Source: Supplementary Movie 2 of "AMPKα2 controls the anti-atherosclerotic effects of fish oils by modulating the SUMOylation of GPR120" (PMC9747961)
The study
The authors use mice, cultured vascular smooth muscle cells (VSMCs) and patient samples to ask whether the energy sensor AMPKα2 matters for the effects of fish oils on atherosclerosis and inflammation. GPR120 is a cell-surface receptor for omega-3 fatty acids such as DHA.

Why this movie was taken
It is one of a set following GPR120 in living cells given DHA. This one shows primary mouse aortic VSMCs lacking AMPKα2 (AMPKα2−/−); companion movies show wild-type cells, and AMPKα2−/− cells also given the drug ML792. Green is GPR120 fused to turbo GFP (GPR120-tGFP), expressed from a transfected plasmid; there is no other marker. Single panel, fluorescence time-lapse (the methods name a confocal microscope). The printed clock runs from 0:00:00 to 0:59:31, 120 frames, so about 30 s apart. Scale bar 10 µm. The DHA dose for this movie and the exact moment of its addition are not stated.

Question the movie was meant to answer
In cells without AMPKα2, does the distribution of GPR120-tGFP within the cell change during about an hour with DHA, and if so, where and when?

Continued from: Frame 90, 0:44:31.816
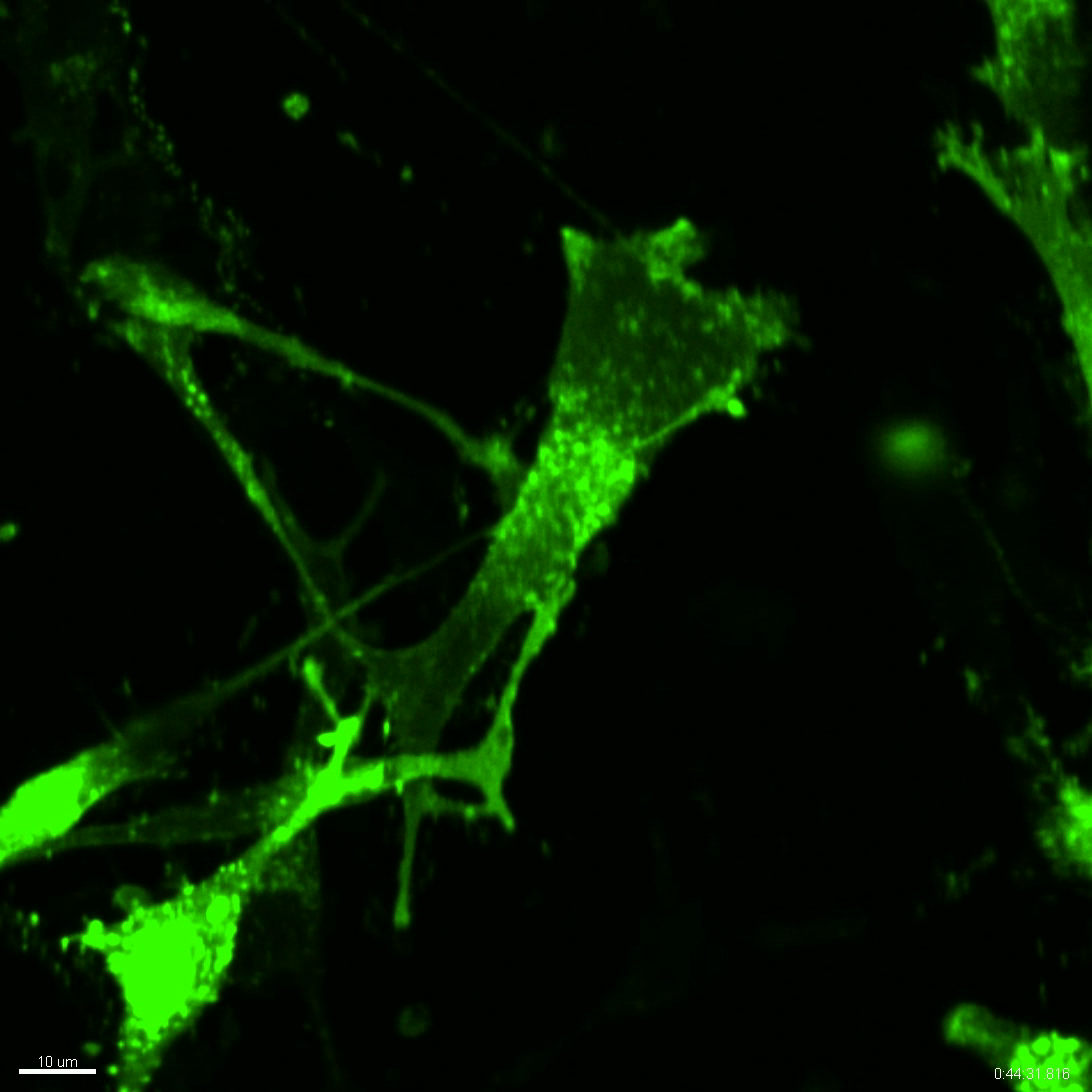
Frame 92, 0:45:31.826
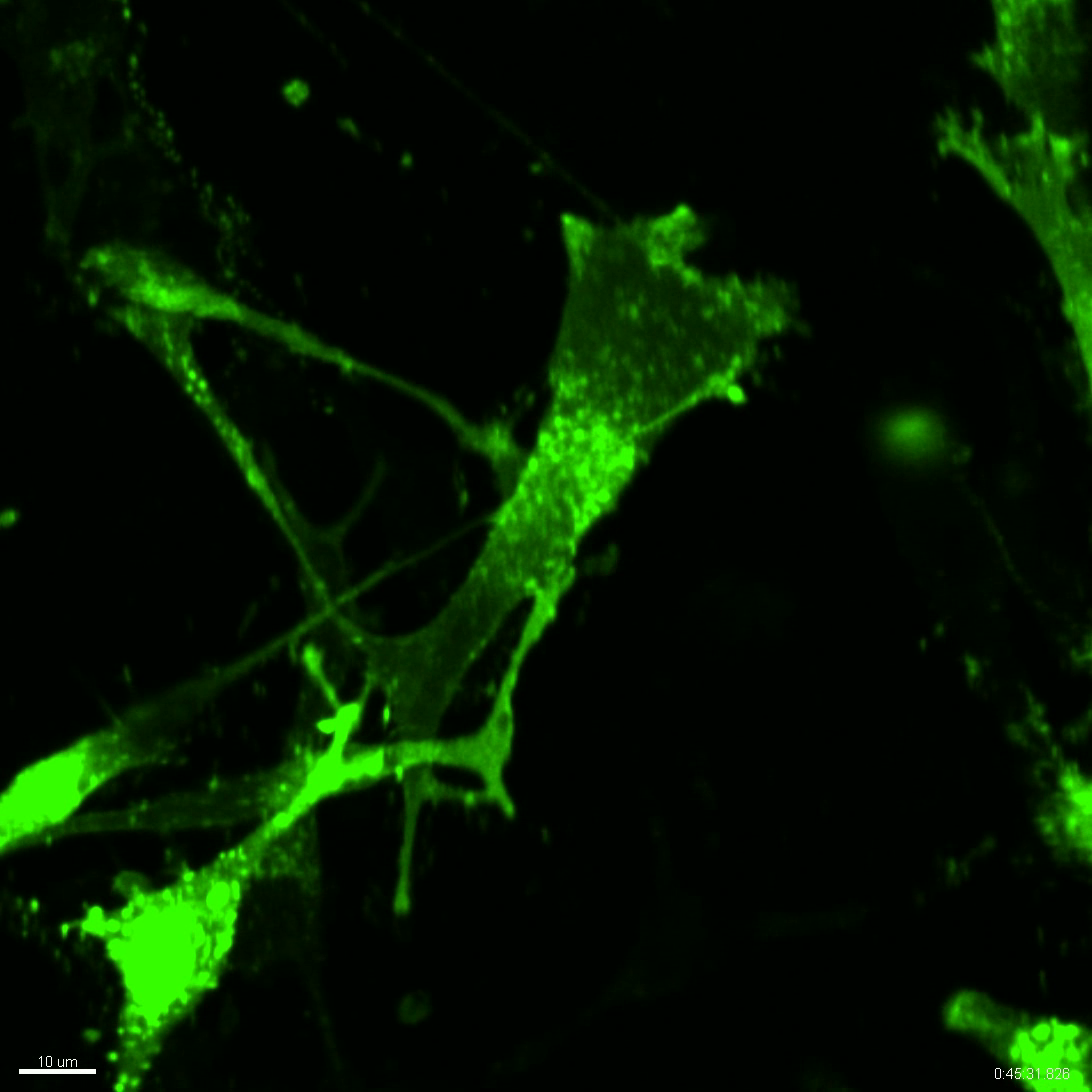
GPR120 shows no redistribution in these AMPKα2−/− cells over this minute. In the central cell, the receptor still outlines the ruffled lamellar margin and slender processes. The puncta over its thicker body neither gather beside the nucleus nor change places, and the edge keeps its share of receptor. The heavily loaded neighbour also keeps its large beads in the same arrangement.

The attached cells shift together by just under two micrometres, mostly in the second half of the minute, while their lamella and branched process tips hold their shape. This is another abrupt movement of the field, not crawling. The faint fragment beside the central cell again moves out of step with it, as loose material would.

By forty-five and a half minutes, any net internalisation remains too small to see, and only exchange through carriers too faint to resolve could still be going on.

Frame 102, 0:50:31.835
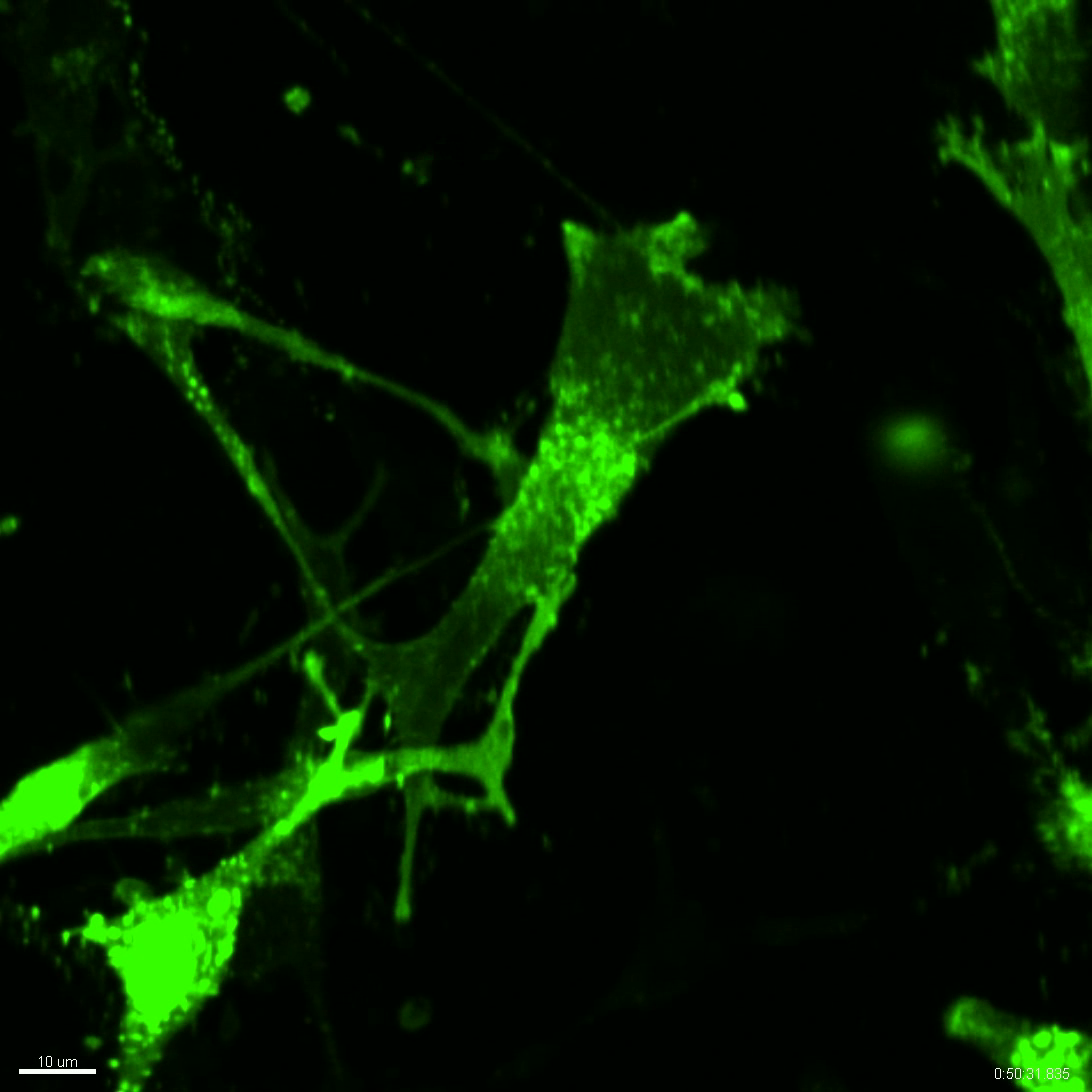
GPR120 still shows no net transfer from surface to interior in these AMPKα2−/− cells over these five minutes. In the central cell, the receptor keeps outlining the ruffled lamellar margin and slender processes. More than four in five puncta over its thicker body, and nearly all of those on the lamella, stay in their individual places, with no perinuclear cluster and no loss from the edge.

The heavily loaded neighbour keeps its large beads in place, and the branched processes hold their tips while the attached cells end up just under a micrometre from where they began, together.

The faint fragment beside the central cell moves about near the cell's flank and is gone from view by the end, probably having floated out of the focal plane. That supports unattached material; nothing shows the cell engulfing it.

Past fifty minutes, even slow net internalisation would have had time to accumulate, and five minutes is ample for living endosomes to reshuffle. Neither happens.

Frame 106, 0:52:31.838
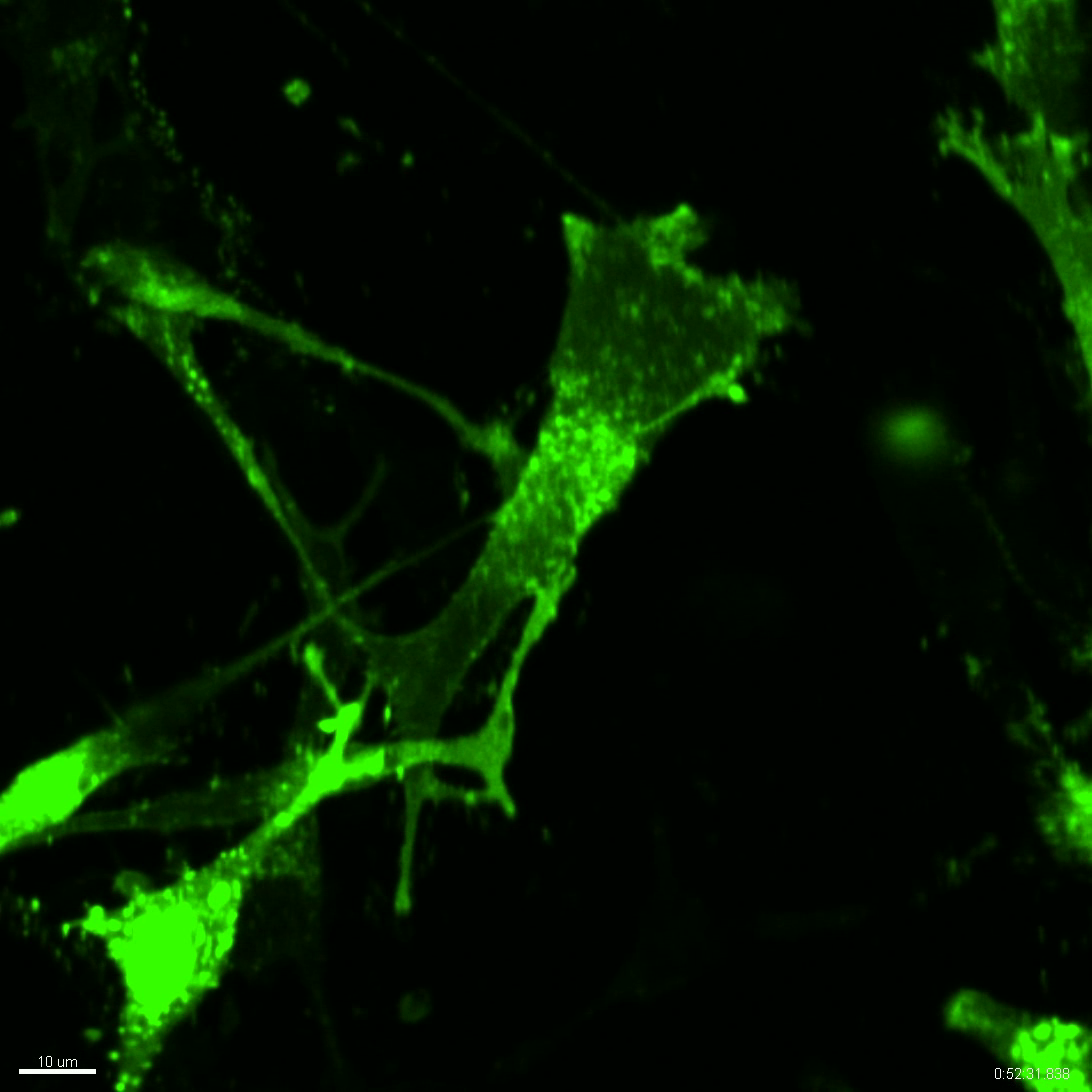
GPR120 keeps the same arrangement in these AMPKα2−/− cells over these two minutes. In the central cell, the receptor still outlines the ruffled lamellar margin and slender processes. More than nine in ten puncta over the lamella and body stay in their own places, with no drained edge and no gathering beside the nucleus.

The heavily loaded neighbour keeps its large beads in place around the saturated body, with no fusion or dispersal, so they have now lasted almost the whole recording. The branched processes hold their tips while the attached cells shift together by about a micrometre, again field movement. Only a few small fragments in the space beyond the central cell rearrange independently, as loose material would.

By fifty-two and a half minutes, a late start to net internalisation isn't visible either. Retention of receptor at the surface would look like this, but so would cells in which all traffic has stopped, and the immobile interior favours the second.

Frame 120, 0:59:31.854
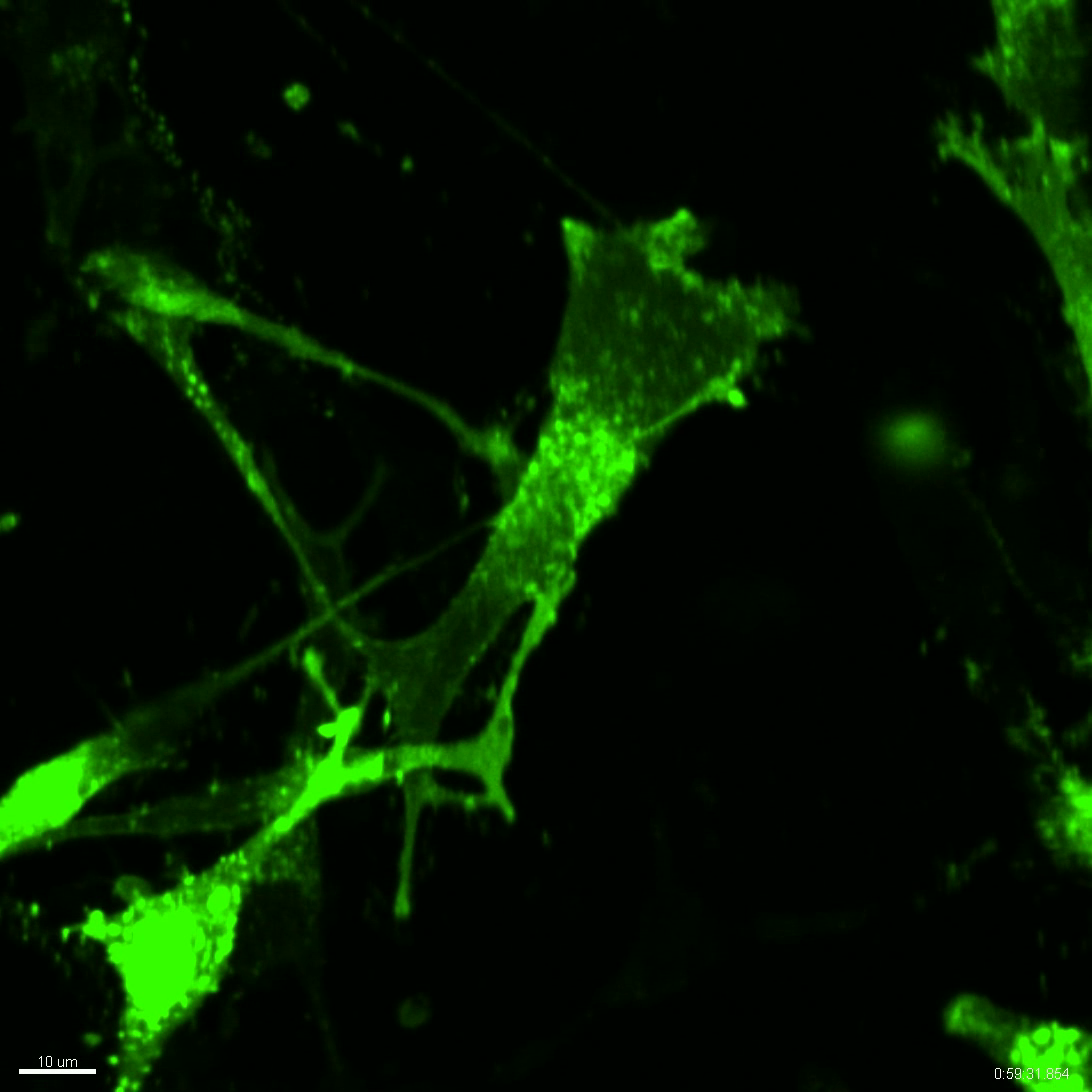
GPR120 ends the hour in these AMPKα2−/− cells with no visible net transfer from surface to interior. In the central cell, the receptor still outlines the ruffled lamellar margin and slender processes in the same proportion to the body as at the start. About 85–90% of its resolvable puncta lie within 0.3 µm of where they lay once the early images cleared, 56 minutes earlier, and the neighbours' large beads and branched tips are equally fixed.

The result could fit impaired uptake without AMPKα2. But blocked uptake alone shouldn't stop every vesicle, ruffle and process, so the cells were probably arrested more generally: unhealthy, energy-depleted, cold or fixed. This movie can't say which, or whether DHA reached them. ML792 inhibits the SUMO-activating enzyme (PMC12145850), so the authors probably suspect that excess SUMOylation, of GPR120 or its trafficking partners, restrains uptake when AMPKα2 is missing. That needs cells whose traffic is visibly running.

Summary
GPR120 at the cell surface senses fatty acids such as DHA. In other cells, agonist-driven arrestin recruitment carries it inside (PMC4100060), so its surface level reflects delivery, uptake and recycling. In these AMPKα2−/− muscle cells, GPR120-tGFP starts on the ruffled lamellar margin and slender processes, with dense puncta over the thicker cell body. That arrangement persists to 59:31, down to single puncta: from 3:31 to the end, about 85–90% of those resolvable in the central cell stay within 0.3 µm of their place. The large beads in loaded neighbours, the ruffles and the process tips are just as still, while loose debris drifts past. The signal falls by roughly a quarter to a third by about 12 minutes, stays low until about 27, and returns to near its starting level by about 41. Margin, body and debris change together, so focus or illumination, not receptor turnover, is the likely cause. The shared shifts of a micrometre or two are field movement, not crawling.

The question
No redistribution of GPR120-tGFP is visible in these AMPKα2−/− cells, so there is no place or onset to give. The margin-to-body ratio stays within a few per cent for the hour, and no perinuclear cluster forms. In the wild-type companion, puncta lose most of their pattern within about five minutes and gather into a bright band in the cell body, as the cell also changes shape. The contrast matches the direction of the authors' idea that uptake needs AMPKα2, but it is not specific: here everything in the cells is still. In another companion, AMPKα2−/− cells carrying GPR120 do show moving puncta, so losing AMPKα2 needn't stop traffic. Balanced recycling would also need moving carriers, and none is seen. Exchange through carriers too faint to resolve, or inside saturated neighbours, would escape notice. The DHA timing is unknown.

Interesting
First, puncta, beads, ruffles and filament-like tips all hold position for an hour. ATP depletion is known to reduce intracellular motion in other cells (PMC7514293), so energy failure, death, cold or fixation are candidates. I'm confident of the stillness, not the cause. A viability dye, a mitochondrial or lysosomal motility marker and a repeat in healthy knockout cells would test it.

Second, the heavily loaded neighbours hold large, round receptor-rich beads. They could be late endosomes, lysosomes or an overexpression-induced store; some at the rim could be blebs, which would also suit damaged cells. Their persistence is clear, not their identity. LAMP1, Rab7 and ER markers, a membrane dye and lower expression would help.

Third, a beaded line of GPR120 puncta borders a very faint neighbour throughout. It may be a low-expressing cell's edge, where receptor clusters, or membrane left by a retracting cell. I'm unsure which. A membrane dye with adhesion and tetraspanin markers would distinguish them.

